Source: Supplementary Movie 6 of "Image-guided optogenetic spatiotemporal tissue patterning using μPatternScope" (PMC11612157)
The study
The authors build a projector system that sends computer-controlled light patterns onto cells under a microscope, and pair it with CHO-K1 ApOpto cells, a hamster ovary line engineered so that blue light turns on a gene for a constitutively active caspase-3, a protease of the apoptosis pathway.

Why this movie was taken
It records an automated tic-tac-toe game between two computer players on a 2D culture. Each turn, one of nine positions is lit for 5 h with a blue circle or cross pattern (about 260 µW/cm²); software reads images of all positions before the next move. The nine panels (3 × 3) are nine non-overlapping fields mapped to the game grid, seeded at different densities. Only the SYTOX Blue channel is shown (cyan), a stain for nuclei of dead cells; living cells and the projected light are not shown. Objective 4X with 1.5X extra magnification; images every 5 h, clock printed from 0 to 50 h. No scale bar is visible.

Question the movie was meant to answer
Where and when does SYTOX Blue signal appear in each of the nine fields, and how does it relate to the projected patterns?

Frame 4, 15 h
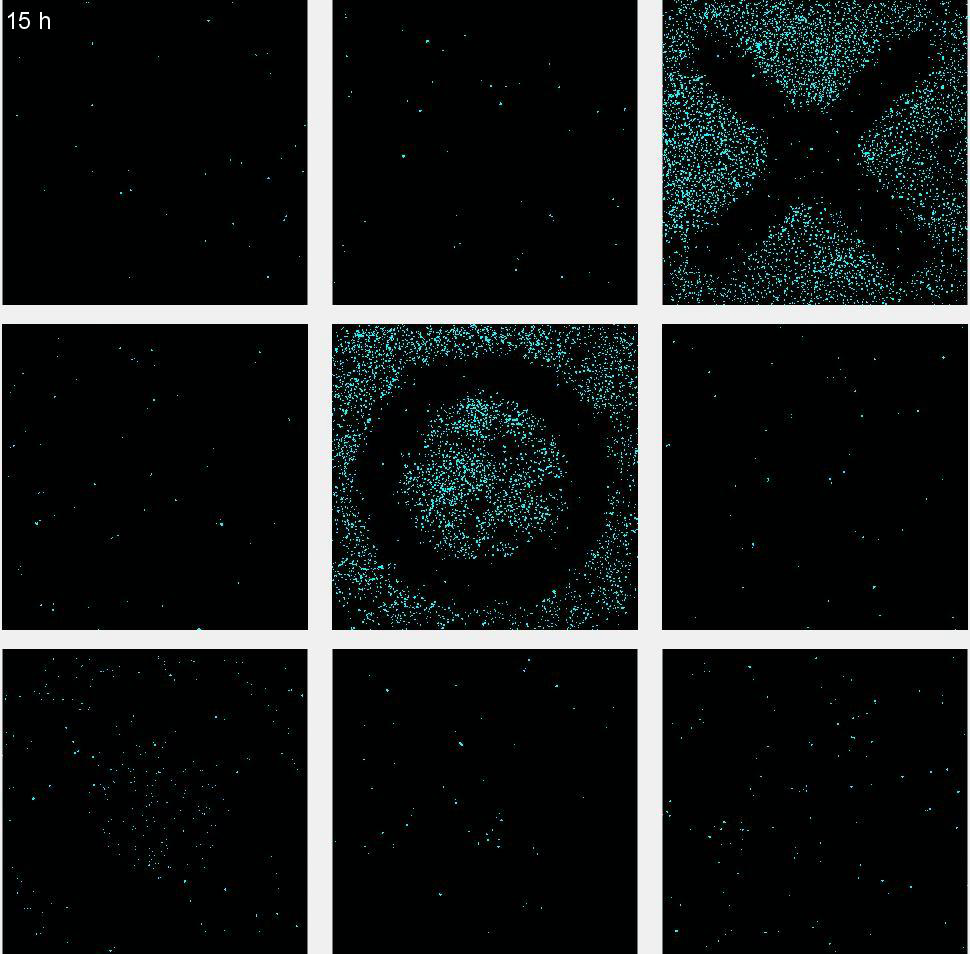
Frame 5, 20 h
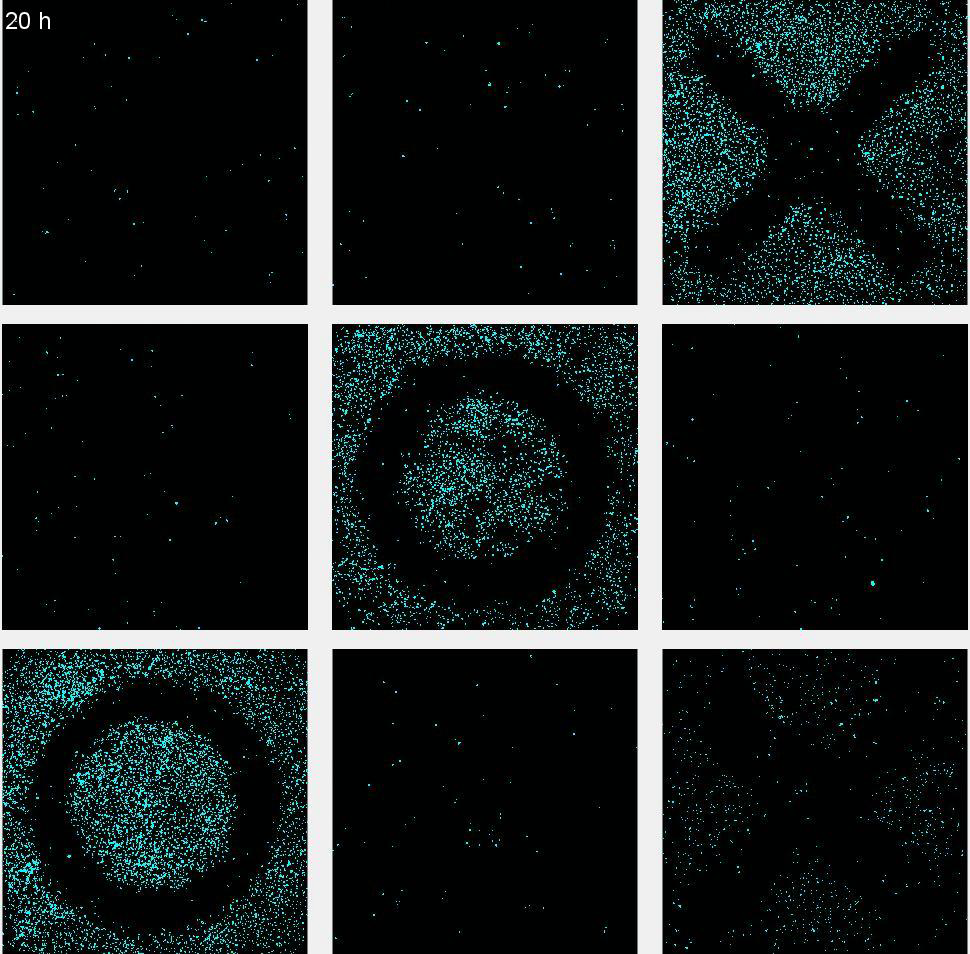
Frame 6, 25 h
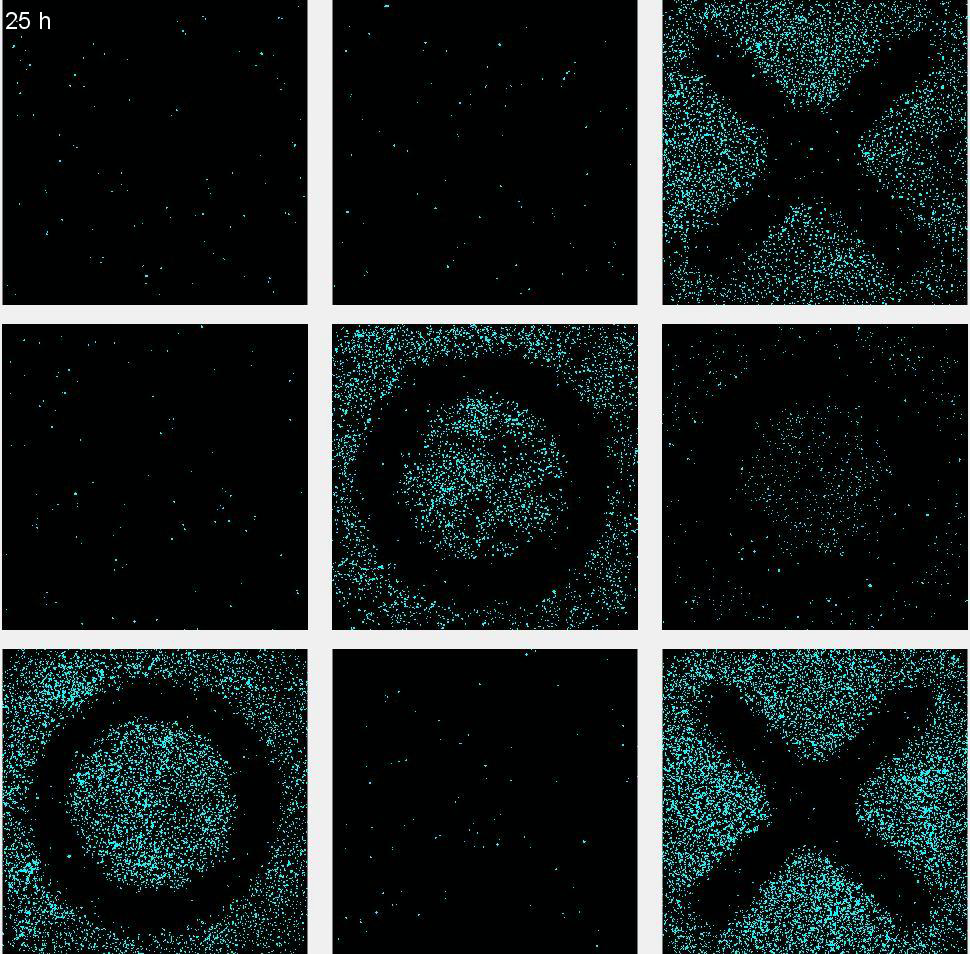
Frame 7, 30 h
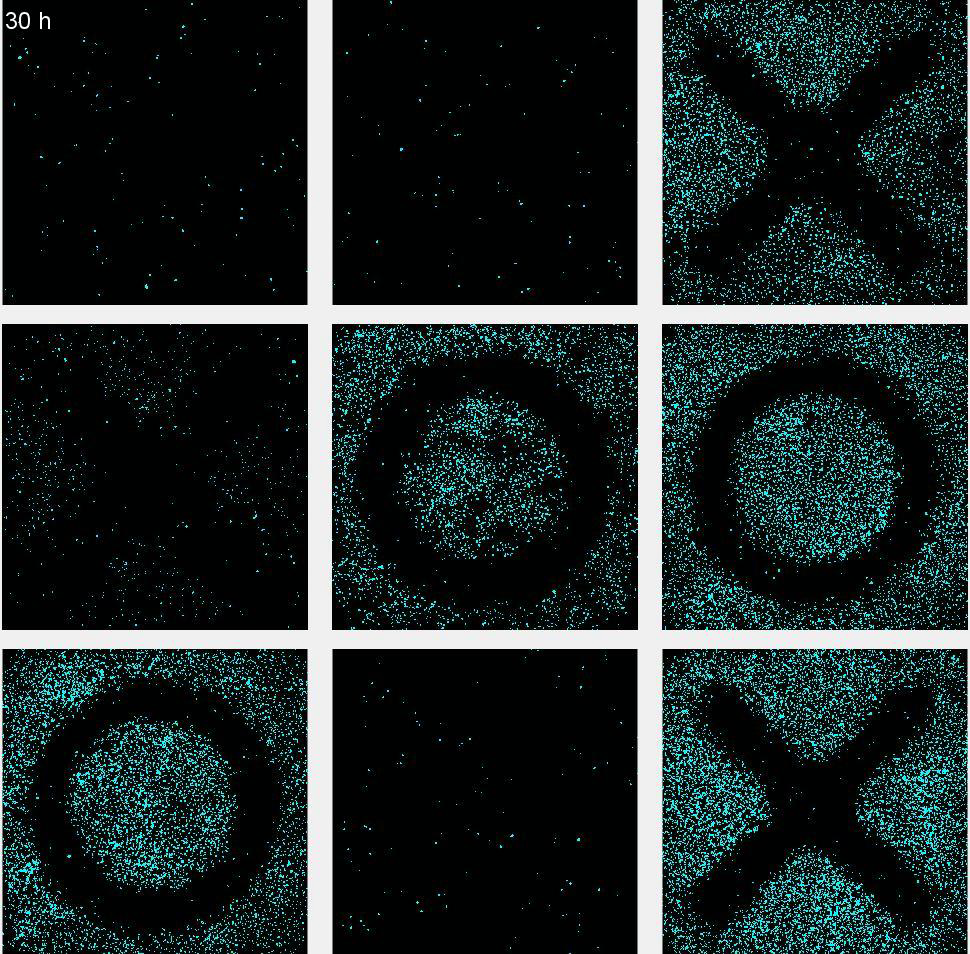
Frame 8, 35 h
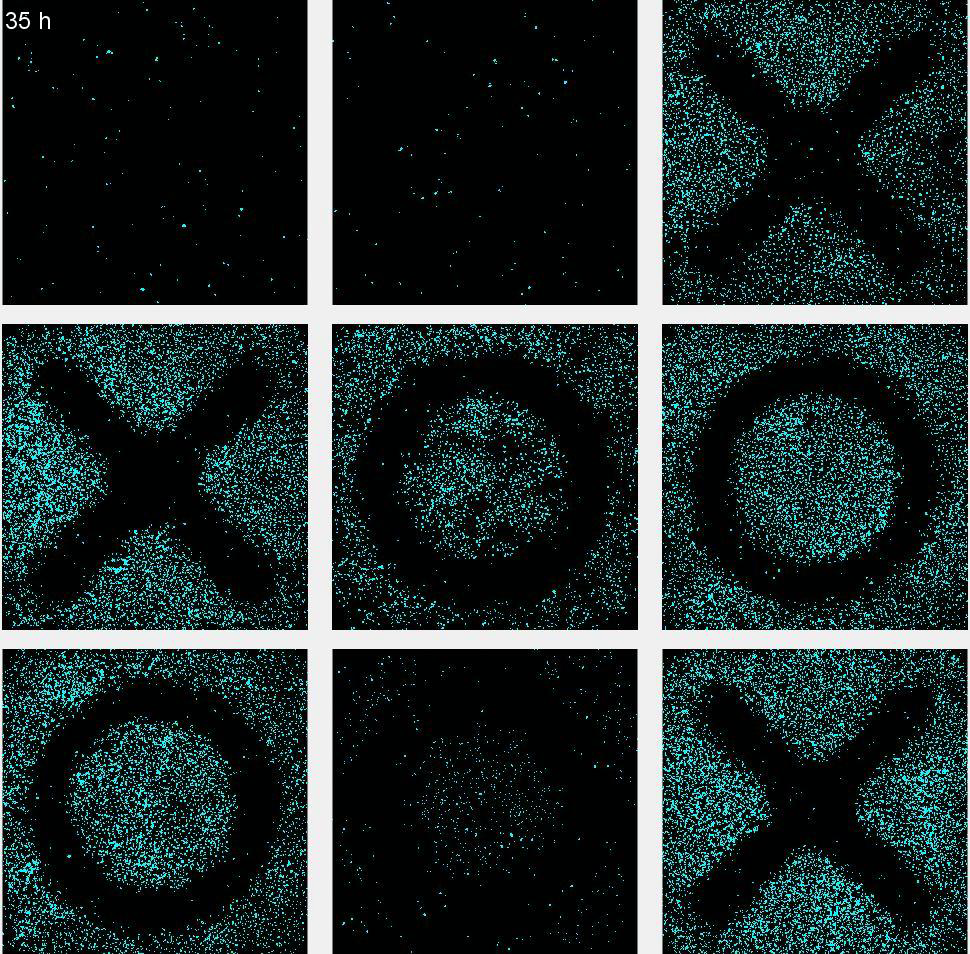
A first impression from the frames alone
Faster death in later-lit fields looks like a step followed by a plateau, and does not track dead-cell density. Seen (counts from my notes): the share of final SYTOX-positive nuclei already present at light-off is about 3, 7 and 6% in moves 1-3, then about 17-18% in moves 4-8, and about 26% in move 9. This is a jump between moves 3 and 4, not a smooth drift. Final counts do not explain it. The bottom-left field (move 3, about 4,000) stayed slow, and the top-left field (move 9, about 3,700) was the fastest although it is one of the sparser ones. Inference: cells may have changed state at around 15 h in culture, for example through confluence, conditioned medium, nutrient loss, or a leaky or stray-light pool of caspase-3 or its mRNA that primes them near threshold. A shift in when images were taken relative to light-off, or one field-specific difference, could mimic a step. There is one field per time point.

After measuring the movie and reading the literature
Cells lit later in the game die sooner
In two of two recorded games, fields that waited longer before being lit tended to show dead cells sooner after the light came on (about 1.6 hours sooner in the game imaged hourly), but the change there is gradual rather than a sudden switch, and its cause is untested.

These cells carry a blue-light switch for active caspase-3. Each game field waits unlit, is lit for 5 h, and is imaged again 5 h later. The first reader saw later fields further along at light-off and read a step at about 15 h.

Limits first. Each time point is one field, in two games. No randomised-order, dark-control or living-cell data are available, so the cause is untested.

The numbers hold. In Movie 6 the share of +5 h deaths already present at light-off is 3, 6, 5, 16, 19, 15, 17, 17 and 27% for moves 1-9. Counting intervals for moves 3 and 4 do not overlap. Threshold, shape and centre against edge do not remove the rise, and projected light does not grow. But 'final' is only +5 h, because panels are frozen afterwards, and the jump corresponds to about 0.8 h of lag.

Movie 8, imaged hourly, repeats the speed-up in 7 lit fields: 0.3, 1, 2.5, 5, 7, 13, 12%. Time to 10% of the +5 h count falls from 6.4 to 4.7 h. Overall 11 of 14 consecutive changes are upward. Whole curves shift, so image timing at light-off is not the cause there. The rise has no special jump at move 4. A log trend beats a step in Movie 8 but only ties in Movie 6. So a step is not established, and a step peculiar to Movie 6 is not excluded.

Whole-field density does not track speed in Movie 6 (rho 0.27), but does in Movie 8 (0.89), where it moves with order. I therefore compared patches matched for dead density and light. Order still predicts share in every bin (rho 0.69-0.88 in Movie 6, 0.95-1.00 in Movie 8 at light-off). Denser patches are slightly faster within 8 of 9 Movie 6 fields, and brighter patches in 9 of 9, so both matter but neither explains the order effect.

Seeding history remains tied to order by design: early moves went to more confluent positions. Recovery after plating, medium ageing or leak may contribute. Unlit fields gain dead spots (14 to 137 in 40 h), as leak or growth would predict. Imaging light is unlikely to be the main primer: the game imaged more often was slower in 7 of 7 matched moves, across experiments.

The paper text, Fig. 5 and supplements do not report it, and eight searches found no match. It is a real, repeated, still confounded effect: equal 5 h turns do not give equal killing at light-off.

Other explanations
1. True step at about 15 h (about 20-25%): for, non-overlapping move 3/4 intervals and flat moves 4-8 in Movie 6, fit tied with log trend; against, absent in Movie 8 (logit increments 1.17, 0.86, 0.73, 0.35, 0.70, -0.06). It could be specific to game 2.
2. Local density: for, in Movie 8 +5 h count tracks speed (rho 0.89, collinear with order), a pooled fit improves when count is added (AICc -24.9 against -21.8, though count is also the denominator), and within fields denser patches are slightly faster in 8 of 9 Movie 6 fields (partial rho 0.13-0.44, one -0.09); against, Movie 8 within-field effect at light-off is weak (-0.05 to 0.28) and order survives matching.
3. Late image timestamps: against, whole hourly curves shift in Movie 8; no exact timestamps seen, so not excluded for single Movie 6 frames. Below 5%.
4. Brighter light later: light clearly matters (brighter patches faster in 9 of 9 Movie 6 fields), but captured projection is flat or falling within each shape (circles 117, 117, 112, 113, 112; crosses 125, 120, 123, 122), and order survives light-matching. Rendered, partly near-saturated image. About 5%.
5. Display or dye: thresholds and median spot brightness (about 185-197 in Movie 6) stable, but spots are near-saturated. About 5%.
6. Imaging light as primer (440 and 470 nm, 300 ms): Movie 8, imaged 5 times more often, is slower in 7 of 7 matched moves; between-experiment comparison. About 5%. Cumulative imaging within a game is not excluded.
7. Leak or stray-light priming: unlit dead spots rise (14 to 137; never-lit fields 3 to 126 and 9 to 122) and pre-light share correlates with speed (rho 0.82 in both), but both also follow time and growth. Untested contributor, about 15%.
8. Residual erythromycin: clones had a passage without it before testing; culture for the games not stated. Low.

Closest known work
Nearest: PMC11612157 (source, opened): same cells, death onset from 4 h and intensity-dependent delay. What is left as new: the lag also shortens with play order/time in culture within each of two games.
PMC10366993 (optoCDE protocol, opened in passages): recommends 30-70% density, notes initial density strongly affects measured IL-1beta, warns of pre-illumination and leak; protein-level tools acting in minutes, no lag against culture age in the passages read.
PMC10754905 (Opto-Casp8, opened in passages): blue-light caspase activation over 0-5 h; no density or age comparison in those passages.
Not opened, abstract openings only: PMC11621146 (blue light and CHO productivity), PMC5493031 (confluence and miR-375); different questions.
Eight title/abstract searches gave no match. They are limited, so an older density or growth-phase result in another inducible system could exist.

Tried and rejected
Step as a general feature (absent in Movie 8); threshold, shape, spot brightness and projection brightness as causes; more frequent imaging giving faster death (Movie 8 is slower, 7 of 7 matched moves); local density as the whole cause (patch matching); last frame as end state (frozen panels); +5 h count as true density (in Movie 8, moves 1-2 were still adding 24-25% of their total in the last hour, moves 5-7 only 5-7%).

